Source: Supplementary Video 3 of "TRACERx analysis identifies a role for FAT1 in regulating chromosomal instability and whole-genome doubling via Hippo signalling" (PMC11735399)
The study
The authors screen genes mutated in non-small-cell lung cancer, then deplete FAT1 in cultured human cells and test DNA repair, chromosome stability and cell division.

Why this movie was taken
It is one of the example movies from long-term tracking of single cells by live imaging. The cells are hTERT-immortalised human retinal pigment epithelial (RPE-1) cells treated with FAT1 siRNA; a separate movie shows control siRNA. Blue is H2B-mTurquoise (chromatin). Red (CDT1) and green (mVenus-geminin) are the FUCCI cell cycle reporters: CDT1 marks G1, geminin marks S, G2 and early mitosis. Overlap with blue makes nuclei look magenta or cyan. Single panel, apparently widefield. The methods give one image every 20 min for over 72 h for this type of experiment, but the interval is not stated for this file, and many frames are repeats. No clock or scale bar. The dashed border with handles in the last frame is a software selection box.

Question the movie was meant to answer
How do a FAT1-depleted cell and its descendants progress through the cell cycle and division, and what do their nuclei look like over time?

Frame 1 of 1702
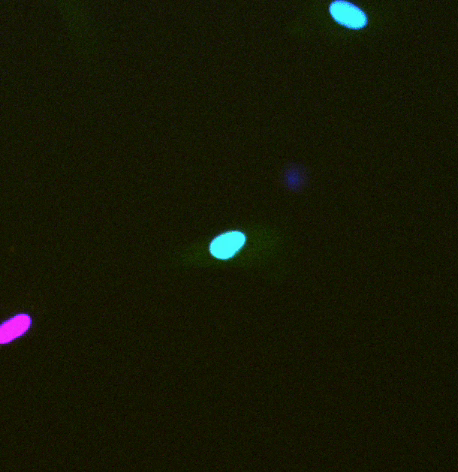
These RPE-1 cells are normally near-diploid and keep p53, and they are dividing out of step with one another after siRNA against FAT1, a large atypical cadherin. H2B marks their chromatin, and the two FUCCI reporters read out which ubiquitin ligases are active. The CDT1 reporter builds up in G1 and is destroyed as S phase begins. Geminin accumulates from S phase until APC/C degrades it late in mitosis. A normal cycle therefore runs from CDT1 to geminin, through chromosome condensation and segregation, to two CDT1-positive daughters with smooth nuclei. The experiment asks whether cells short of FAT1, and their descendants, keep to that sequence or show delays, faulty division or misshapen nuclei.

The central cell, probably the one to be tracked, is in S or G2: its nucleus carries geminin without evident CDT1, and weak geminin-channel signal outlines its spread cytoplasm. A second cell near the top is in the same window, while a cell at the left edge is in G1, with CDT1 in its nucleus. All three are in interphase, with smooth, oval nuclei and no visible micronuclei, though the signal looks saturated and would hide internal chromatin texture. The faint, blurred, H2B-only spot is probably an out-of-focus dead cell or fragment.

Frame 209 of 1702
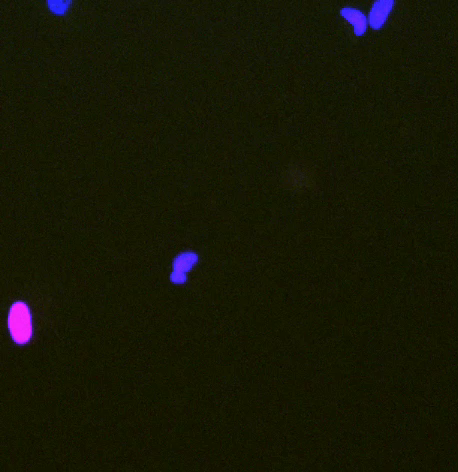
The central cell has completed mitosis and its daughters have entered G1 with misshapen nuclei. It rounded up with its chromosomes on a metaphase plate while geminin, freed by nuclear envelope breakdown, filled the cell. The next image shows two well-separated, compact chromatin masses in two small daughters that still hold a little geminin, and the one after shows none, so APC/C acted promptly and this mitosis was quick. No chromatin bridge is visible, though anaphase itself fell between images. The distortion appears only afterwards, as the nuclei re-form: one becomes notched, and its cell crawls away out of view; its sister's pinches into two unequal lobes. CDT1 begins to build weakly in this sister, as expected in early G1.

The upper cell also divided from a clear plate, and its daughters' nuclei are bent at first. At the top edge a third cell rounds up, then shows chromatin without geminin. Because distortion follows an apparently clean separation, faulty nuclear reassembly or cytoskeletal force on soft new nuclei is at least as likely as missegregation, and early-G1 RPE-1 nuclei are often irregular even in normal cells.

The neighbour that began in G1 keeps intense CDT1 and a smooth nucleus, so it is in a long G1 or arrested.

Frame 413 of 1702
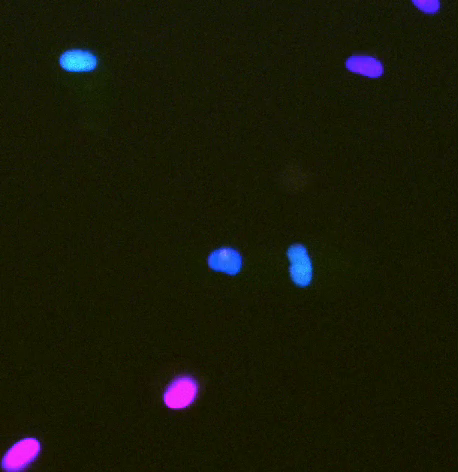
The daughters with misshapen nuclei have left G1 and started S phase, so their abnormal shape did not stop them cycling. Two cells now sit near the centre. One has a two-lobed nucleus and is the pinched daughter; the other comes in from the side where its notched sister left, so it is probably that sister, though I can't confirm it. In each, the modest CDT1 built up in G1 is abruptly destroyed, the mark of S-phase onset, and geminin then climbs as APC/C-Cdh1 switches off. The two-lobed nucleus goes first, roughly nine images before the other. Both nuclei remain indented, while the upper pair, still in G1 with weak CDT1, have rounded out, so much early-G1 distortion is transient. The bright spot in the later-entering nucleus is probably a debris particle, taken up or lying over it, not CDT1, since it sometimes lies clear of the nucleus.

The neighbour that began in G1 still carries intense CDT1, as does a similar cell that moved in from below. Such high levels fit prolonged G1 or quiescence, since the reporter keeps accumulating while S phase is delayed; the cycling daughters built up far less. Another cell, at upper left, has strong geminin and is in S or G2.

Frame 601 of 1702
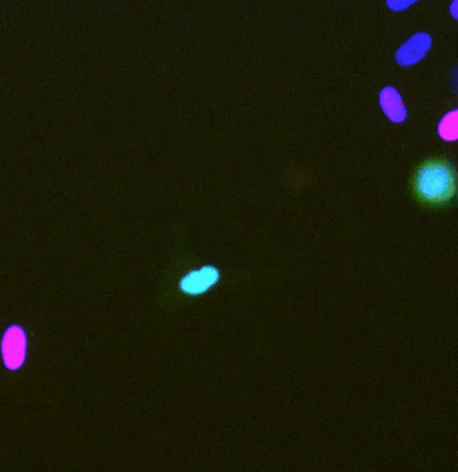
The two-lobed daughter has advanced through S phase, probably into G2, with APC/C-Cdh1 still off: its nuclear geminin rises steadily and there is no evident CDT1. Its constriction persists as the nucleus turns and the cell migrates, so this is no passing early-G1 distortion. A lasting defect from nuclear assembly, uneven lamina or sustained cytoskeletal force could explain it, but widefield cannot show whether the lobes form one nucleus or two touching ones. The notched cell also gained geminin, then crawled out of view. The bright particle had come to lie beside its nucleus, confirming that it was not nuclear CDT1.

The smooth-nucleus cell from the upper left migrated past these two and is probably the one now rounding up for mitosis at the right. Geminin surrounds its chromatin, suggesting nuclear envelope breakdown, although no metaphase plate is visible.

The strongly CDT1-positive neighbour at the left still hasn't entered S phase, strengthening the case for prolonged G1 or quiescence.

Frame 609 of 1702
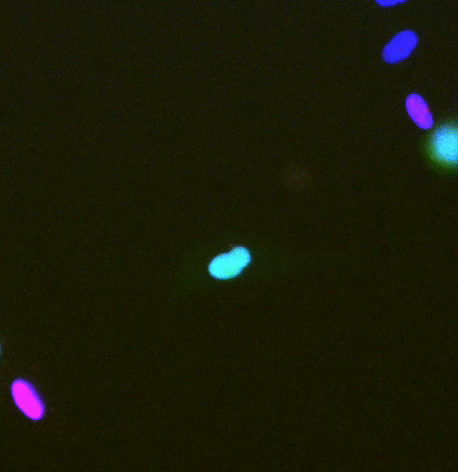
The two-lobed daughter stays in late S or G2 and keeps migrating. Its nucleus still holds strong geminin without evident CDT1, so APC/C remains off, and the constriction between its lobes persists as the cell moves. The nucleus covers slightly more area and its signal is a little less intense, probably because it has flattened as the cell spread, not because geminin is being destroyed.

The rounded cell at the right has crept to the field edge without dividing. It keeps geminin both over and around its chromatin, which fits early mitosis before APC/C-Cdc20 destroys geminin. With no plate resolved in this blurred, partly cropped view, its exact stage stays uncertain, and so short an interval cannot show a mitotic delay.

The G1 neighbours move in different directions, so this is individual migration. The intensely CDT1-positive one at the left has turned and travelled without entering S phase, showing that its long G1 or quiescence doesn't stop it moving.

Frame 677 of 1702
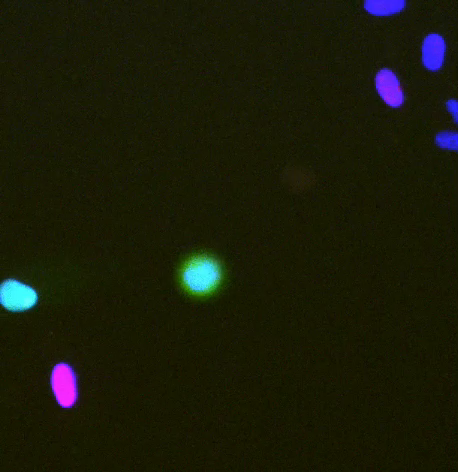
The two-lobed daughter has entered mitosis and stays there. Geminin spreads from its nucleus through the whole cell, so the nuclear envelope has broken down, leaving an uneven, indented chromatin mass. The cell then rounds up but does not divide. Persistent geminin indicates that APC/C-Cdc20 has not triggered its destruction, probably because the spindle checkpoint still senses unattached chromosomes. At 20 min per image, this would exceed an hour, longer than usual for RPE-1 cells, but the interval is unconfirmed. Blur in the rounded cell hides chromosome alignment.

The rounded cell at the right was indeed mitotic: after its own sustained rounding, it yields two H2B-positive daughters without geminin. At least one nucleus looks irregular, although its mother's was smooth, so misshapen nuclei can arise anew, perhaps transiently.

A geminin-positive cell re-enters at the left, in S or G2, perhaps the notched sister. The strongly CDT1-positive neighbour remains in G1 or quiescence.

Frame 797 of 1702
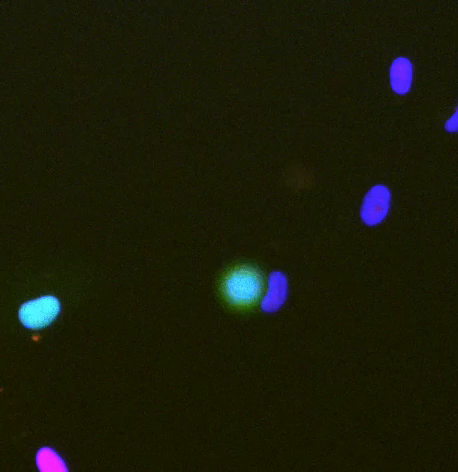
The two-lobed daughter is held in an abnormally long mitosis: it stays rounded throughout, with geminin filling the cell and no division. The arrest has already lasted nearly a third as long as this cell's preceding interphase, or more than 6 h if images are 20 min apart as in the study's control movie. RPE-1 mitosis normally takes about 50 min (PMC11821534). Sustained spindle-checkpoint inhibition of APC/C-Cdc20 is the likeliest cause, though blur still hides the chromosomes. Geminin declines slowly, by about a sixth. General bleaching is an unlikely reason, because geminin in the neighbouring cell does not fall in parallel over most of this time. Slow degradation despite the checkpoint, which could lead to slippage, fits better, although focus drift and a dying cell aren't excluded.

One newborn daughter from the right crawls to this cell, which shifts toward it, as a loosely attached mitotic cell might. The newcomer's nucleus stays bent, with little CDT1, so its deformity has outlasted mitotic exit.

The geminin-positive cell at the left has an indented nucleus and carries a nearby particle, strengthening its identification as the notched sister. It remains unrounded in S or G2, with geminin high until it perhaps begins to dip at the very end.

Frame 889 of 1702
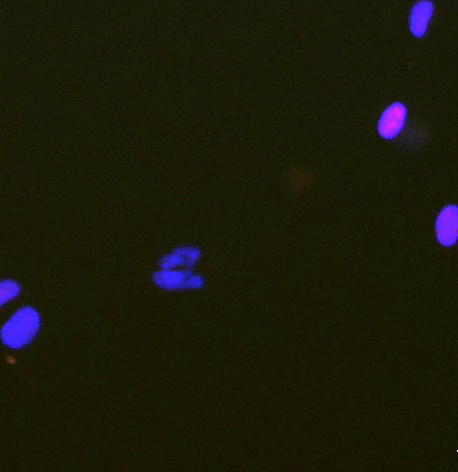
The two-lobed daughter leaves its prolonged mitosis without producing two separate daughters. It had stayed rounded for about 24 images, roughly 8 h at 20 min each. Geminin then vanishes within about one image while the cell is out of focus, so APC/C has become fully active but any attempt at anaphase is hidden. Compact, lumpy chromatin comes back into focus, and the cell respreads with one cluster of irregular, ring-like H2B-positive lobes, probably because nuclear envelopes re-formed around scattered chromosome groups. This fits mitotic slippage, although failed segregation followed by failed cytokinesis could look the same. The cell is probably tetraploid, and CDT1 has not clearly risen.

Its presumed notched sister also loses geminin, but differently: the signal starts falling well before its sibling's collapse and fades gradually over about ten images, roughly 3-4 h. It keeps a single large nucleus without rounding or dividing. The different kinetics argue against a fault in the geminin channel. They match p53- and p21-dependent collapse of G2 into a tetraploid G1-like state, in which RPE-1 cells with damaged DNA lose geminin over hours, not within 30 min as in normal mitosis (PMC12316910). Nothing here reports DNA damage or p53, however.

The bent-nucleus newcomer crawls past the lobed cell, remaining separate from it. CDT1 rises in smooth-nucleus cells at the right, marking G1.

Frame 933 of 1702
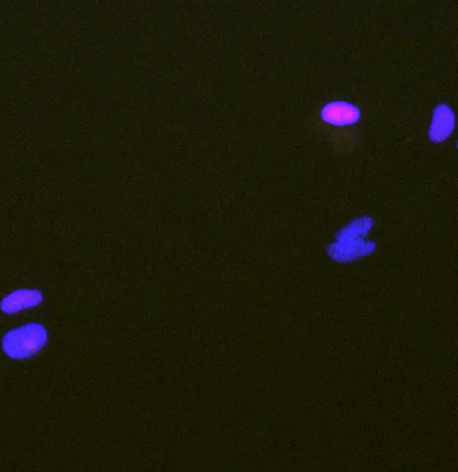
The lobed cell stays alive after its failed division and migrates as a single unit. Its H2B-positive lobes travel a long way together, keeping their grouping instead of drifting apart. This strengthens the case that they share one cytoplasm, probably as a tetraploid cell. The gap between the lobes closes at one end, leaving a deep cleft, probably because the lobes have been pressed together or overlap; widefield can't show whether they have fused. Geminin stays absent and CDT1 isn't evident, which fits early G1 after mitotic exit, before the reporter builds up.

The presumed notched sister also remains without geminin and undivided, making a brief signal dropout less likely and supporting exit from G2 without mitosis. No cell in view has geminin to confirm the channel, however. The new bright patch over its nucleus is probably its companion particle, not CDT1.

The smooth-nucleus cell accumulates more CDT1 as its G1 continues. At the upper right, another nucleus bends and partly straightens as its cell turns, so some interphase distortion is reversible.

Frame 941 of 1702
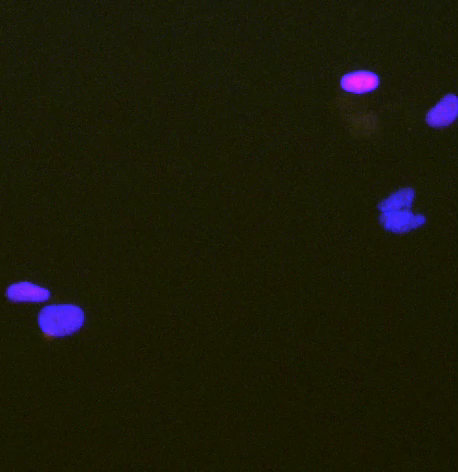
The lobed cell keeps migrating as one unit after its failed division, and its lobes now look pressed together rather than fused. As it moves up and to the right, a narrow seam with little H2B signal separates the upper lobe from the larger lower one, where the chromatin looked continuous before. This favours separate nuclear envelopes, or at most a thin bridge, within one probably tetraploid cell; widefield can't exclude a connection above or below the seam. The cell still shows neither geminin nor evident CDT1, so its cell cycle state hasn't visibly changed.

The presumed notched sister still has one large, undivided nucleus without geminin. The patch that lay over the nucleus is now at its edge, confirming that it was the companion particle rather than nuclear CDT1.

The smooth-nucleus cell keeps strong CDT1 as it migrates, so it remains in G1. Its neighbour's bent nucleus straightens as it turns, again showing reversible interphase deformation.

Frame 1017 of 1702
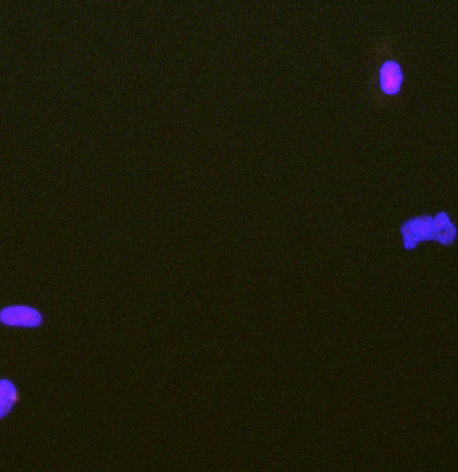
The lobed cell is still alive, still motile and still in one piece well after its failed division. It crawls out at the right edge and later returns with all its lobes together; the distinctive nucleus makes the identification fairly secure. The lobes now lie side by side and touch, so their grouping is flexible, and widefield cannot show whether they are joined. One has a small H2B-poor hole, which could be a nucleolus, a gap between folded lobes, or a nuclear envelope that re-formed around a ring of chromosomes. Geminin is still absent and CDT1 is only slightly higher than before it left, so the cell has not visibly entered S phase.

The upper-right neighbour, whose nucleus earlier bent and straightened, is now smooth and oval and gradually gains CDT1 as its G1 continues. The strongly CDT1-positive cell has left through the top, so the remaining nucleus there is probably this neighbour.

The presumed notched sister still has one undivided nucleus without geminin, and CDT1 now rises modestly across that nucleus, not only where its particle overlaps it. A cell that left G2 without mitosis and settled into a G1-like state would do this, so the gain strengthens that reading.

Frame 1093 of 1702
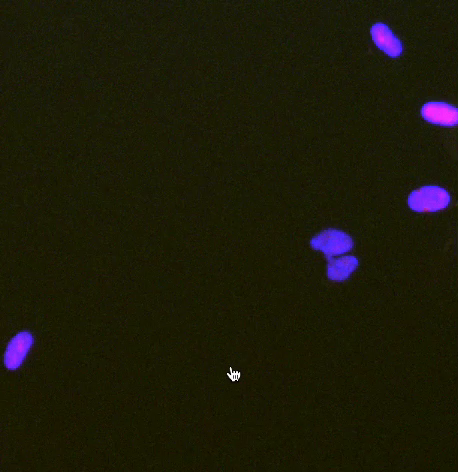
The lobed cell remains undivided and seems to carry one nucleus, or two tied together, rather than a cluster of independent nuclei. As it crawls back toward the field centre, its lobes unfold into a larger and a smaller body with smoother outlines. A thin H2B-positive strand persists between them, shifting the balance from my earlier "separate envelopes" toward a physical link. It could be a narrow nuclear neck or a chromatin bridge left by incomplete segregation; widefield can't say which. The small H2B-poor hole is lost from view as the lobes rearrange, so it was probably a fold or gap, though a change of orientation could also hide it.

The lobed cell still lacks geminin, so S phase has not visibly begun. Its CDT1 is low but climbing slowly in both lobes, to about the level this lineage reached in its previous G1. That fits G1 after the failed division, with lobes able to import the reporter. Smooth-nucleus neighbours hold more CDT1, but some may have been in G1 for longer.

The presumed notched sister exits at the left. A different cell at the right now has a similar particle on its nucleus, so the particle alone was weak evidence of identity.

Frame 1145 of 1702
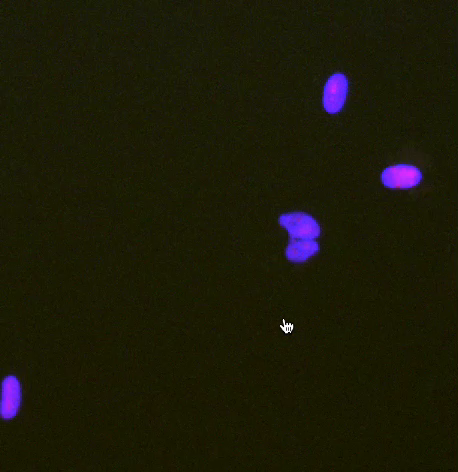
The lobed cell remains undivided and in G1, and its two nuclear bodies fold toward each other without visibly merging. The gap between them narrows to a seam, while the H2B-positive link on one side shortens and broadens like a hinge. Because the link persists through this movement, a continuous nucleus with a deep cleft becomes more plausible, although overlapping lobes could look the same in widefield. Cytoskeletal forces on a soft, misshapen nucleus are a likely cause of the folding.

CDT1 keeps rising in the lobes, by about a quarter over this interval, with geminin still absent. It now exceeds what this lineage reached in its previous G1. This confirms G1 after the failed division and shows that the abnormal nucleus can still accumulate the reporter.

The particle-bearing neighbour starts with about twice as much CDT1 and gains only slightly, its nucleus smooth and oval, so it is further into G1. An intensely CDT1-positive cell passes along the right edge, probably in prolonged G1 or quiescence. No cell in view visibly enters S phase or mitosis.

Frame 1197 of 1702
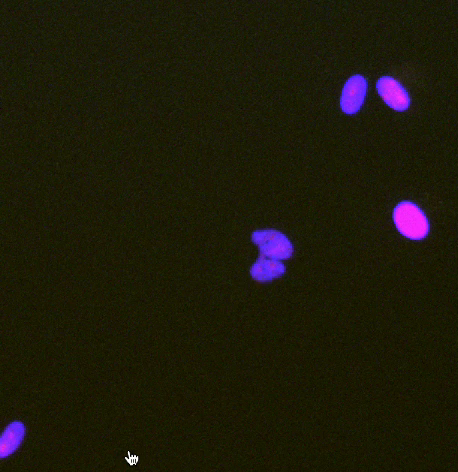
The lobed cell still hasn't begun a visible new S phase after its failed division. It has now gone without geminin for about 42 images, against 28 in its preceding G1, or roughly 14 h against 9 h at 20 min per image. A p53-dependent arrest is a plausible explanation: in other work, most RPE-1 cells that spent over 60 min in mitosis arrested in the next G1 (PMC11821534), and this one spent hours. Nothing here reports p53, though. CDT1 continues its slow rise in both lobes, now well above this lineage's previous G1 level, as the reporter does while S phase is delayed.

The cell drifts slowly while its two nuclear bodies keep their H2B-positive hinge and open cleft. The lasting link favours a connected nucleus, though overlap remains possible.

An intensely CDT1-positive cell crawls in from the right with a smooth, oval nucleus, probably the one seen passing there earlier. The two upper neighbours move closer together, still CDT1-positive, in G1. No visible cell has geminin or is dividing.

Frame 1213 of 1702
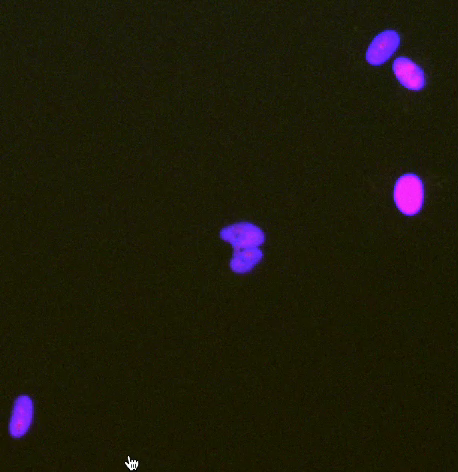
The lobed cell remains in G1 without geminin, and its two nuclear bodies fold closer together about their H2B-positive hinge as it drifts. The cleft closes down to a small H2B-poor gap, with the hinge on one side and the pressed-together lobes on the other. Folding can therefore enclose a hole between lobes, which supports the earlier reading of the transient hole as a fold or gap rather than a nucleolus. Cytoskeletal forces probably drive this bending, and the hinge's persistence again favours one deeply cleft nucleus, though overlap isn't excluded. CDT1 edges up a little further, continuing its slow rise, though tighter folding could add to the apparent signal over so short a time.

The two upper neighbours migrate away side by side with smooth, CDT1-positive nuclei, so they stay in G1. The intensely CDT1-positive cell turns and moves slightly without entering S phase. A smooth, elongated nucleus with moderate CDT1 comes fully into view at the lower left, another G1 cell of uncertain ancestry. This short interval adds little to how long the lobed cell's possible arrest has lasted.

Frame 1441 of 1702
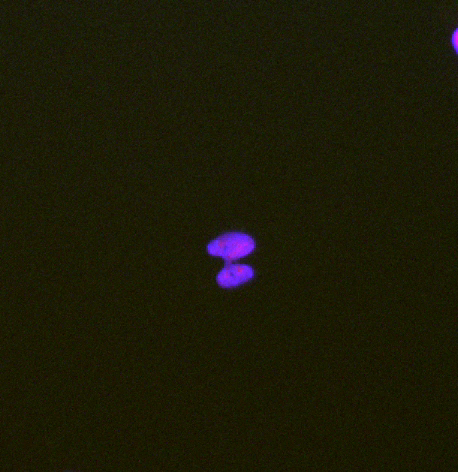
The lobed cell's nucleus unfolds again without separating. Its two bodies swing apart from the pressed-together state into a larger and a smaller smooth-edged lobe, yet a thin H2B-positive neck still joins them. A link that survives repeated folding and opening is hard to explain by chance overlap, so the lobes are probably physically tethered. Widefield still can't distinguish a narrow nuclear neck from a chromatin bridge left by failed segregation. Small H2B-poor spots in both lobes may be nucleoli.

The cell remains alive, undivided and without geminin, so no new S phase is visible. CDT1 is now diffuse in both lobes and a little higher again, the end of a slow rise since mitotic exit that fits a continuing G1. The changing images stop about 57 images after geminin was lost, roughly 19 h at 20 min each and about twice the length of this lineage's previous G1. The rest of the interval repeats one image, so it adds no time to the possible arrest.

The intensely CDT1-positive cell migrates up and away, still in G1 or quiescence, and the other G1 neighbours leave too. The lobed cell is left almost alone.

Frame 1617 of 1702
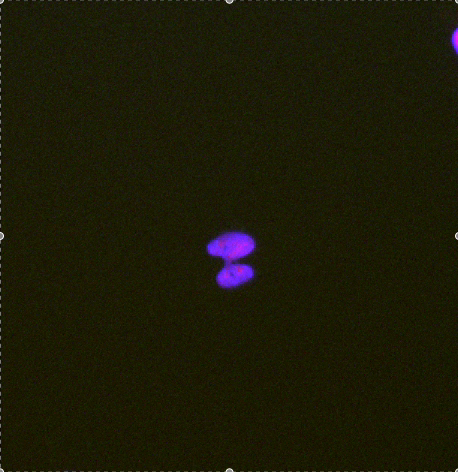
The lobed cell shows no biological change here: its two tethered lobes, the nucleolus-like spots and the CDT1-positive neighbour at the edge all stay exactly in place. Cells this motile would not hold so still, so this is almost certainly one repeated image, and it can't lengthen the possible G1 arrest or show that the cell has stopped moving.

The lineage therefore ends with one live, undivided, probably tetraploid cell, its H2B-positive lobes joined by a thin neck, without geminin and with modest CDT1. It got there from a smooth-nucleus mother through a daughter with a lasting nuclear constriction, then a prolonged mitosis that failed to make two cells. That sequence fits a defect inherited from one division and worsened in the next. Whether the cell would later re-enter S phase is unknown, and linking these faults to FAT1 loss needs the control movie and many more cells.

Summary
RPE-1 cells order their cycle by timed protein destruction: CDT1 is lost as S phase starts, and APC/C removes geminin as mitosis ends. Each distinct image is held for about 8-9 movie frames until about frame 1318; hours below assume 20 min per image, as stated for the study's control movie but not for this one. The FAT1-siRNA-treated central cell begins with a smooth, geminin-positive nucleus. It divides quickly and apparently cleanly (37-58), but both daughters re-form misshapen nuclei. Both lose CDT1 and enter S phase (about 290 and 365). One keeps a constricted nucleus through S/G2, rounds up at about 625 and stays in mitosis for about 24 images (8 h), probably because the spindle checkpoint restrains APC/C. It loses geminin at about 829 and respreads as one cell with several H2B-positive lobes, probably tetraploid. The lobes then fold and open around a lasting link while CDT1 rises slowly and geminin stays absent, marking G1. Its presumed sister loses geminin gradually (about 787-865) without mitosis. Neighbours divide or stay CDT1-positive. The ending repeats one image, so it shows no additional survival or arrest.

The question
The movie answers partly. One lineage moves from an apparently complete division to misshapen daughters, S phase, lasting nuclear constriction, prolonged mitosis (625-829), failed division and a lobed, tethered nucleus in G1, without S phase for about 57 images (19 h) against 28 (9 h) in its previous G1. Nuclear abnormality therefore did not block S phase but preceded a worse division. In other work, most RPE-1 cells spending over 60 min in mitosis arrest in the next G1 through p53 (PMC11821534), so a long G1 here is expected from the delay alone. Chromosome alignment and segregation are unresolved, so slippage and failed cytokinesis remain alternatives. The sister's identity is only presumed, and no micronuclei are clearly seen. Later S-phase entry is unknown. Linking these defects to FAT1 depletion requires the control movie, knockdown confirmation and many more lineages.

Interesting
1. The presumed sister loses geminin over about ten images (3-4 h), keeps one undivided nucleus and then gains CDT1. The slow loss starts before the lobed cell's abrupt one, so it is not a shared imaging fault. It matches p53-p21-dependent G2-to-G1 collapse, which leaves tetraploid RPE-1 cells after DNA damage (PMC12316910). Confidence is moderate; the cell's identity is still presumed. Continuous tracking with a p21 reporter, DNA-content measurement and p53 depletion would test it.

2. The H2B-positive link between lobes survives repeated folding (1093-1318). It could be a nuclear neck or a chromatin bridge. Physical tethering is likely; its type is uncertain. Confocal imaging of lamin and centromeres, plus photobleaching a freely diffusing nuclear protein in one lobe, would test continuity.

3. The lobed cell's CDT1 rises about fivefold after mitotic exit (880-1306), above its previous G1 level. Its brighter neighbours may simply be older in G1: the bent-nucleus newborn gains CDT1 at a similar pace after its own birth. So the misshapen nucleus seems to import the reporter normally, and the rise fits a delayed S phase. Two cells can't establish a rate; measuring CDT1 against time since mitosis in many cells, with EdU labelling, would test this.

